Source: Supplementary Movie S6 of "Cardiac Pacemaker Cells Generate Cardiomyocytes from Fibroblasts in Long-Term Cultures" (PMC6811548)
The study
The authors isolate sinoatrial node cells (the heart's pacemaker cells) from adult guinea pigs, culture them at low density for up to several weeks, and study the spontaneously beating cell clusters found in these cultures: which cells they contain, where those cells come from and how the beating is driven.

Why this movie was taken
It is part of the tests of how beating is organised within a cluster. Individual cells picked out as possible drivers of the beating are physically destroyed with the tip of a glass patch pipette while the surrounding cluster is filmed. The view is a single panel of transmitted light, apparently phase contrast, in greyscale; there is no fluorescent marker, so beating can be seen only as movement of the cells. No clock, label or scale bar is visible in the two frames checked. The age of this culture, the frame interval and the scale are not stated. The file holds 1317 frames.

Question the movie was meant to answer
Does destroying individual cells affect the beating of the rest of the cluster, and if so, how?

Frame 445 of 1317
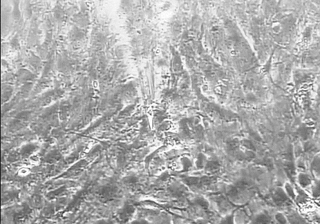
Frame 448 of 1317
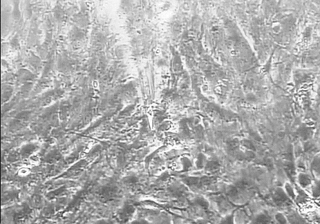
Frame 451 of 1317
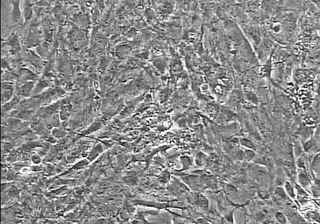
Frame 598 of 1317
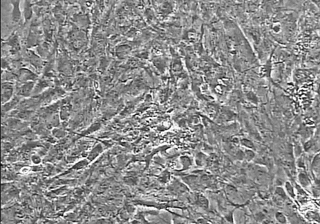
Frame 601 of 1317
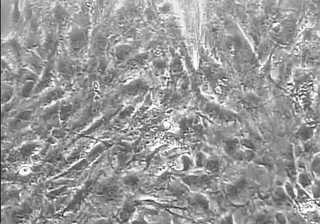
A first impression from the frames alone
Loss of a leader alone cannot easily explain the pause: the silenced cells contained a strip that later paced itself. Seen: after the last beat near frame 292 the unpunctured arm stays relaxed and silent to the cut at 448, missing about a dozen beats. The strip within that arm later beats alone, every 9 frames or so (841-988), faster than the intact cluster. Inference: if the strip could already pace, losing the central patch should have let it take over within a few cycles. The pause then points to active suppression through still-open junctions: injury current, calcium load, or overdrive suppression by the former leader. Otherwise the strip gained automaticity only later. The notes offer 'driver lost' and 'stunned' as equals; the later frames favour stunning or suppression.

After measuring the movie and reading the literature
Wounding one heart cell briefly silences its neighbours
In one cultured patch of beating heart pacemaker cells, crushing a cell was twice followed by seconds of silence in nearby tissue that was later seen beating by itself, much as already reported for laser-killed heart muscle cells.

Three cells in one beating cluster are crushed in turn. The claim was that the arm beside the first wound falls silent although part of it could pace itself, so losing a leader does not explain the silence. What would decide this (voltage, calcium, wound-free silencing, or isolating the arm before injury) was not done and cannot be recovered from the movie.

The silence is real. The cluster beats every 11.1 frames, normally even with the pipette in place, and stops after frame 292. Until the cut at 448, about 14 missed beats, the arm moves by no more than a few percent of a beat. It is not all relaxed: from about 298 tissue draws in on the pipette tip at twice the systolic displacement, and the neighbouring strip is pulled and stretched. The far arm is still and uncontracted. A smaller inward pull follows puncture 2 and a weak one puncture 3.

The first reader missed stronger evidence. Right after the splice (451-598) the entire arm beats by itself every 12.3 frames with the centre dead. After puncture 2 the strip gives two lone beats 63 frames apart and, after a splice, beats every 8.7 frames. So in 2 of 2 crushes that left survivors, silenced tissue was later seen beating independently; after the third nothing resumed.

The likeliest cause, at about even odds, is current or ions leaking from the ruptured, still-connected cell. Slow calcium spread cannot explain why the far arm missed its very next beat; an injury current or simple loss of drive could. Several results speak against certainty: lost drive with a slow restart fits as well, splices hide recovery times, the strip's rate before injury is unknown, its period under the third pipette was nearer 10.7 than 8.7 frames, and the comparison used to dismiss mechanical pull crosses a refocused splice. The statement that later frames favour suppression is reasonable but unproved, and overdrive suppression, which the reader counted as active suppression, is really a form of leader loss.

The paper's Supplementary Fig. S2 already marks the three parts and plots roughly 160, 147, 223 and 0 beats per minute, but breaks its time axis at each crush and omits the pauses. A 2020 laser study, PMC7771078, reported the core phenomenon: one killed cell temporarily silences connected heart muscle cells. What is left is one new instance in a sinoatrial-derived cluster, and a caution that an immediate stop does not by itself identify the driver.

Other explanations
1. Driver lost and the next site slow to start, including overdrive suppression (about 30%). For: the arm's own rate (~146) is below the cluster's (~162); the immediate arm stop fits lost drive. Against: an overdrive of about 10% should leave only a short pause (established physiology, untested here); the strip (~207 later) exceeds the arm it was coupled to, yet was silenced by crush 2, but its rate before injury is unknown. Movement onset does not show the centre leading: strip and centre start together, about 0.3 frame (10 ms) before the arm. Mechanical onset is not voltage, so this is weak.
2. Automaticity gained, or rate raised, only after injury (about 12%). Not excluded; the strip's period changing from 8.7 to about 10.7 frames (poor fit) argues that its rate is not fixed.
3. Mechanical pull silences the neighbours (about 5%). Against: tissue around wound 1 is still drawn in at 451-598 while the arm beats (1.5-1.6 px near, 0.7 px in the far ring, so about 0.9 px net, similar to the pause). Weakness: this compares across a splice with refocus and a background shift of about 0.7 px; the 0.01 px control is within one clip; the last such comparison gave an unspecific ~0.6 px at all distances.
4. Artefact of focus, light, repeats or pipette contact (about 3%). Against: 80 frames of normal beating under the same pipette and light; background flat; the same measure finds the lone beats in pause 2.

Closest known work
PMC7771078 (opened), the nearest: laser killing of one cell in beating rat embryonic cardiomyocyte clusters temporarily stops connected cells, which recover (half-recovery 53 s near, 27 s far), with a slow sustained Ca2+ rise spreading at 4-9 µm/s, argued to pass through Cx43 junctions. Left as new here: adult guinea-pig sinoatrial-derived cluster, serial crushes, and silenced parts later seen beating independently, in one cluster.
PMC12325465 (opened): review citing spread of hypercontracture between paired cardiomyocytes through gap junctions by Na+ passage (originals not opened). Ischaemia-reperfusion, no pacemaker pause.
PMC8178324 (opened): joined hES cardiomyocyte clusters beat slower than either alone and speed up after separation, against plain overdrive suppression. No injury.
PMC8122935 (search abstract only): review, chemical coupling through gap junctions is key in spreading injury between connected cells.

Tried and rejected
Refresh-frame spikes rejected as beats. Aliasing of the 8.7-frame rhythm judged unlikely from the folded beat shape. Simple projection suggested contracture in the strip, but flow and divergence show it was pulled and stretched. Movement-onset maps identified no central leader. Pull as the cause of silence judged unlikely, on imperfect across-splice evidence. Searches on depolarising load and hypercontracture in cell pairs found nothing directly on point. No tool calls remained for further measurements after the check.

